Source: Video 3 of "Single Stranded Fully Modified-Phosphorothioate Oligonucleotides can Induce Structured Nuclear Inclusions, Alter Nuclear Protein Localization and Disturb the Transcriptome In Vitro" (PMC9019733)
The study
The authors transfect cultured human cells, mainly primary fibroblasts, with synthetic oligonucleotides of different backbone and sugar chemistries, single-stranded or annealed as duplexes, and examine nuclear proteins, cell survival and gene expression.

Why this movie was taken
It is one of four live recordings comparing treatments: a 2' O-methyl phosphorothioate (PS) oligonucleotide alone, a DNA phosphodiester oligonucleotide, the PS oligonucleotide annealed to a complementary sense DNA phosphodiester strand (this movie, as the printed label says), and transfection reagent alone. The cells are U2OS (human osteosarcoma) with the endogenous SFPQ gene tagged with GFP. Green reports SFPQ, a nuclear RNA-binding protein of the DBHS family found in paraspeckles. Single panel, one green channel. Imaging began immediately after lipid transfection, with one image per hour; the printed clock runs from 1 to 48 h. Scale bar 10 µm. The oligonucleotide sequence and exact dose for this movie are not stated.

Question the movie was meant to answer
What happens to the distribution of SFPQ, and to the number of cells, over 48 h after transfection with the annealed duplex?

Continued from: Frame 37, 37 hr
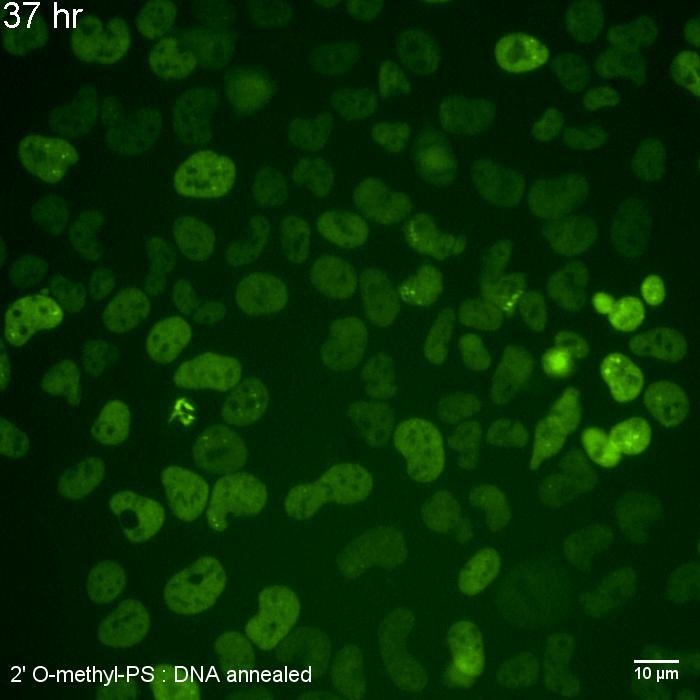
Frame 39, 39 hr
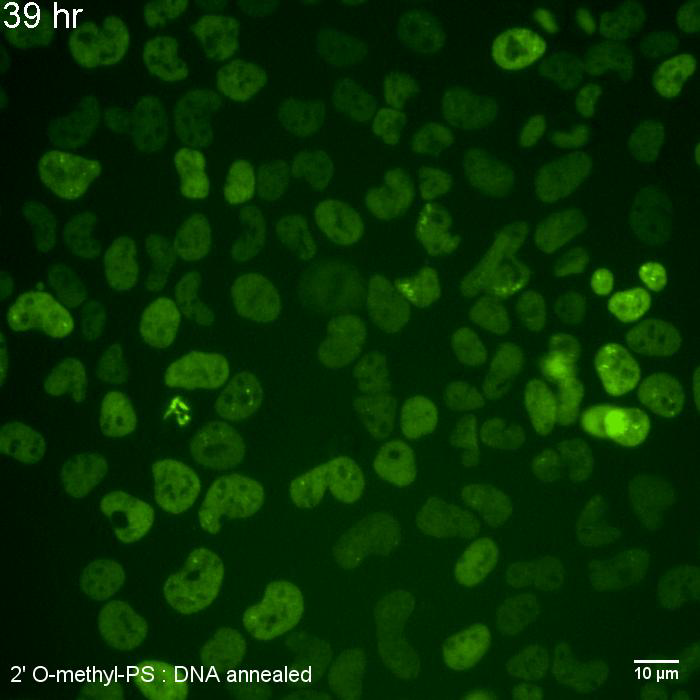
Mitosis keeps running through SFPQ's release and re-import cycle, with at least five cells completing division. The bright oval left-of-centre nucleus becomes two blurred bodies with cytoplasmic GFP-SFPQ at 38 h, then two sharp daughters by 39 h. The large bean-shaped central nucleus spreads SFPQ through an angular cell at 38 h and is two nuclei an hour later. The dim lower-right patch also yields a pair, while a central nucleus, intact at 38 h, now spreads faintly, probably entering mitosis. Both blurred glows near the top resolve into ordinary nuclei by 38 h, so they were probably mitotic cells.

The three bright right-hand nuclei gain gaps and puncta, strengthening the multipolar-division reading. In the bright pair below them, the last surviving nucleus of the 14 to 16 h multipolar division slides across its neighbour. The intense patch is probably where the two overlap rather than an SFPQ aggregate, though that nucleus is also losing its clear gaps. The three central nuclei keep one-sided puncta without forming strands; the mid-left strands persist alone.

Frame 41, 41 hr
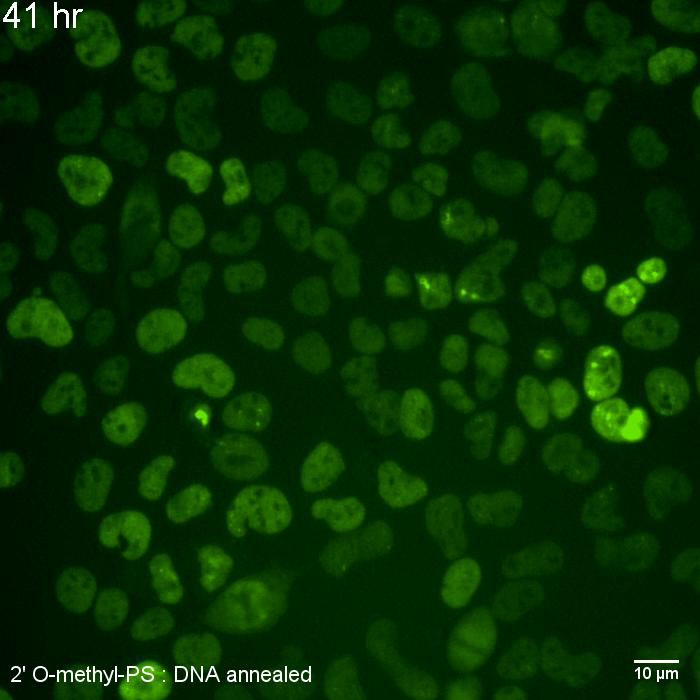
Two minor changes set this interval apart from the continuing mitosis: the long-lived SFPQ aggregate compacts, and one bright nucleus probably condenses. The mid-left strands, still a network at 40 h, become a dense body with a faint halo by 41 h. This late collapse or clumping of the aggregate probably comes from a dead or dying nucleus, although rotation could contribute.

In the bright right-hand pair, the two nuclei lie almost fully over each other at 40 h. At 41 h a dense, gap-free body protrudes beside a neighbour that keeps its gaps and bright puncta, so one nucleus has condensed, probably in death. The surviving neighbour's texture suggests that the dense body is the last nucleus of the 14 to 16 h multipolar division, which would leave none of those three viable.

At least six cells complete division. The bent lower-central nucleus passes through two blurred, cytoplasm-leaking bodies at 40 h before daughters sharpen, while two large lower-left nuclei split within an hour. A lower cell shows a metaphase-like SFPQ-poor band, and two tapered cells spread SFPQ into their cytoplasm, probably entering mitosis.

Puncta brighten in two central nuclei without forming strands.

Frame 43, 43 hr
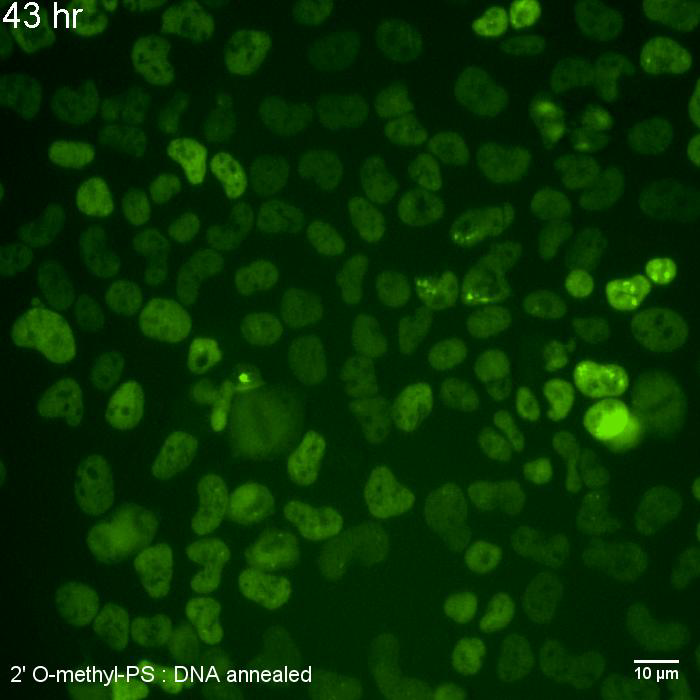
These U2OS cells go on releasing and re-importing SFPQ through mitosis late in the recording. At upper left, one bright nucleus is ragged at 42 h, with GFP-SFPQ scattered in its cytoplasm, and two daughters replace it by 43 h, so clumping there again marks mitosis. The lower metaphase cell and its bright oval neighbour leave four nuclei, and both tapered cells divide by 42 h. In the lower left, the large notched nucleus becomes two blurred bodies, probably telophase daughters. Two rounded cells now show metaphase-like SFPQ-poor bands.

The mid-left aggregate shrinks to a bright spot and shifts beside one of these rounded cells. It could be debris pushed or engulfed by neighbours. The dense right-hand body goes out of focus, then overlies its neighbour, consistent with a detaching, dying cell. Near the upper right, capped, blurred bodies could be late mitosis or fragmentation.

Three central nuclei keep one-sided puncta without general SFPQ depletion.

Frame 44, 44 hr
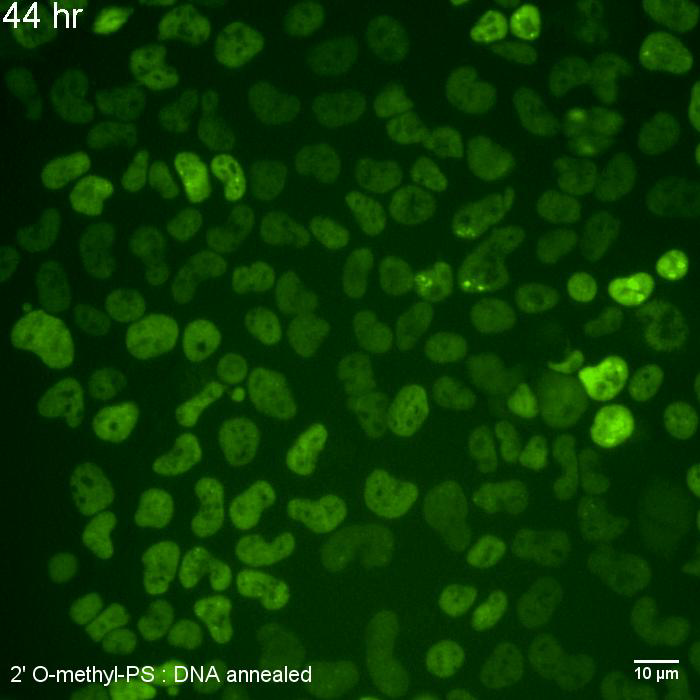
Both rounded cells whose SFPQ-poor bands I read as metaphase plates have divided: the one beside the aggregate and the one at the right now leave daughter pairs with gaps or even GFP-SFPQ. The two blurred lower-left bodies separate into sharp nuclei, confirming telophase, and two blurred neighbours to their right regain crisp outlines, as expected once re-import is complete. Release and recovery of SFPQ can thus fit within one frame interval this late after transfection.

New mitoses probably begin on the right, where two cells spread SFPQ faintly through large outlines and a gap-bearing oval nucleus turns granular with a fading interior, although early death could also explain the latter.

The mid-left aggregate's intense spot is gone, leaving a small, smooth body, probably residual debris. The dense right-hand body no longer covers its neighbour and may have detached or shifted onto the nucleus above. A ragged body nearby condenses into a crescent, consistent with apoptosis. The three central nuclei retain puncta without forming strands.

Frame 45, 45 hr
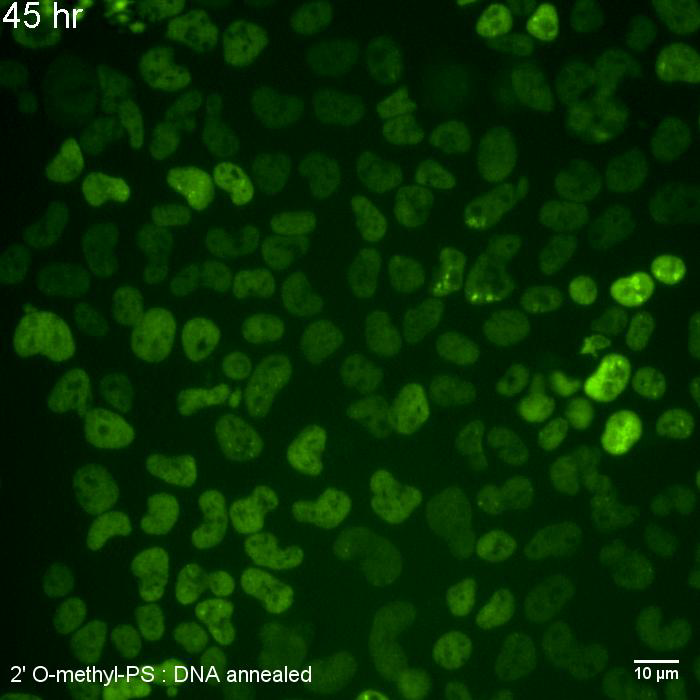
SFPQ release at mitosis remains reversible in these cells, and several suspected divisions now resolve. The large rounded cell beside the bright right-hand pair disappears, and compact, blurred bodies occupy its place, probably daughters still re-importing GFP-SFPQ, although crowding prevents clear pairing. The big faint outline near the right edge gives way to small, dim nuclei. The granular oval nucleus above is replaced by a smaller smooth nucleus and possibly a sister at the edge, favouring mitosis over the early death I considered. At upper left and top centre, two nuclei become broad, faint patches, probably newly entering mitosis.

Death remains local: the condensed crescent becomes a small, jagged remnant, and a bright tapered cell at the upper left gives way to scattered bright fragments, probably apoptosis. The capped upper-right bodies become a lobed, gap-bearing mass, making post-mitotic reassembly more likely than fragmentation.

The three central nuclei retain puncta, rearranged in one but without strands. The mid-left residue also persists, so widespread SFPQ sequestration is still absent.

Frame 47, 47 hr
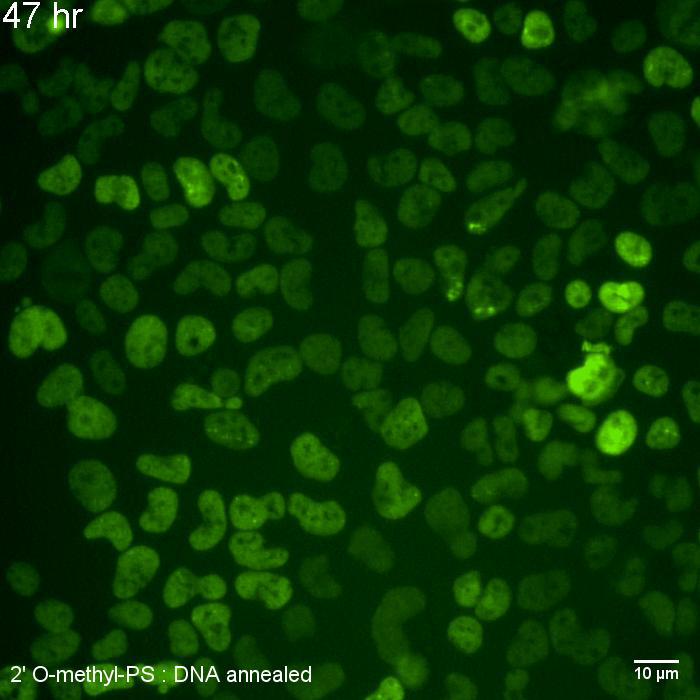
These U2OS cells are still dividing at 47 h, and about 160 nuclei are now in view against 45 at 1 h, close to two doublings, though migration may contribute. The broad faint patches at upper left and top centre become daughter nuclei by 46 h, confirming mitosis. The dim notched lower-central nucleus and the curved lower-right one each release GFP-SFPQ through a large faint outline at 46 h, then form two nuclei by 47 h. Two new faint outlines, at the left and top centre, probably mark further mitotic entries.

Two blurred bodies beside the bright right-hand pair sharpen into nuclei, supporting re-import. The pair's upper nucleus gains a dense lobe and faint halo, perhaps from an overlying dying cell or early SFPQ release; the jagged remnant persists against it.

The upper-right lobed mass loses its outline and becomes clumped, so reassembly is less secure than I suggested; death or renewed mitosis is possible. The three central nuclei keep clustered puncta without forming strands, so the duplex still causes no general SFPQ aggregation.

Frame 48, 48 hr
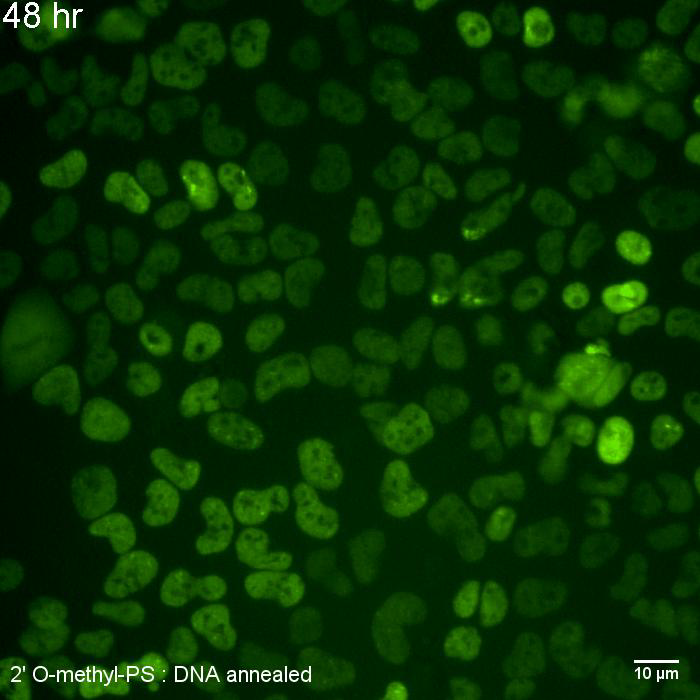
At the end of the recording these U2OS cells are still entering and leaving mitosis, so 48 h with the duplex has not stopped proliferation or SFPQ re-import. The large notched left-hand nucleus releases GFP-SFPQ throughout a broad cell crossed by a darker band, probably metaphase. The bright oval to its right yields two smaller nuclei within the hour, and the faint outline above becomes a dim pair.

In the bright right-hand pair, the upper cell also spreads SFPQ evenly around a plate-like band, so its earlier halo was early mitotic release rather than an overlying dying cell. The upper-right clumped mass separates into blurred bodies, favouring division over death, while the notched nucleus beside it turns granular with a cytoplasmic haze, probably late prophase.

Intense puncta persist in three central nuclei and brighten in two at upper left; enlarged paraspeckles or local PS-strand binding could explain them. General SFPQ aggregation never appeared, consistent with duplex masking, although uptake was not measured here.

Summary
SFPQ fills these U2OS nuclei diffusely, is excluded from gaps that are probably nucleoli, and gathers in a few puncta that are probably paraspeckles. Each mitosis resets this pattern. GFP-SFPQ spreads through the cell as the envelope opens, avoids the likely metaphase plate, and returns to daughter nuclei within about one or two hours, with gaps reappearing.

At 1 h about 45 whole nuclei show the interphase pattern. Divisions are visible by 4 h, with bursts at 6–10 h and 22–25 h, and cells are still dividing at 48 h. About 160 nuclei are in view at 47 h, close to two doublings, though migration may contribute.

A few cells depart from this. From 7 h one mid-left nucleus gathers SFPQ around a nucleolus-like gap, and by 13 h it has lost its diffuse SFPQ to bright puncta, then strands, which persist until they compact at 41 h and leave a small residue. Scattered nuclei condense and vanish, probably by apoptosis, including both daughters of a 12–13 h division. A bright cell forms three unequal nuclei at 14–16 h; two of these die at 33–35 h and the third probably condenses by 41 h. A second cell probably divides into three at 33–34 h.

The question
After transfection with the duplex, most cells keep SFPQ diffuse and nuclear, apart from reversible release at mitosis. One clear strand-like aggregate forms (18 and 32 h), and a few nuclei keep bright puncta (41 and 48 h). Nuclei increase about 3.5-fold (compare 1, 18, 32 and 48 h), with only scattered death.

The movie answers clearly for this field: there is no general SFPQ redistribution and no net loss of cells. The companion recordings sharpen this. With the PS strand alone, SFPQ strands and clumps appear in several nuclei by 26 h, bright condensed bodies accumulate, and nuclei increase only about 1.5-fold. Reagent-only and DNA phosphodiester cells increase three- to four-fold, like the duplex cells. Annealing therefore goes with near-control behaviour. Why is only partly answered: the DNA strand may mask PS binding, but poorer uptake of the duplex would look the same, because oligonucleotide was not imaged, dose is not stated, and each treatment is one field.

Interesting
1. Bright, one-sided SFPQ puncta mark the large irregular nucleus and its descendants through divisions at 18 and 33 h (1, 32, 41, 48 h). They were present at 1 h, probably before much oligonucleotide arrived, so an inherited tendency toward large paraspeckles is likelier than retained PS strand. I am fairly sure of the lineage, not of the structure. NEAT1 FISH and labelled oligonucleotide would separate these.

2. One nucleus converts nearly all its SFPQ into a network that lasts more than a day. A similar network forms with the PS strand alone, and I found none in the reagent-only or DNA recordings, so PS strand freed from the duplex is a good guess; aggregation in a dying nucleus remains possible. The change is certain, the cause is not. Labelled oligonucleotide, a caspase reporter and photobleaching would test uptake, death and solidity.

3. All three nuclei from the 14–16 h multipolar division seem to fail, but only 18 to 27 h later, after re-importing SFPQ and regaining gaps. Multipolar divisions typically give inviable progeny in other cells (PMC10602348), so some death here may follow faulty mitosis rather than the duplex. I am sure of two fates and less so of the third, which overlapped a neighbour. Chromatin and caspase markers, scored against reagent-only cells, would help.

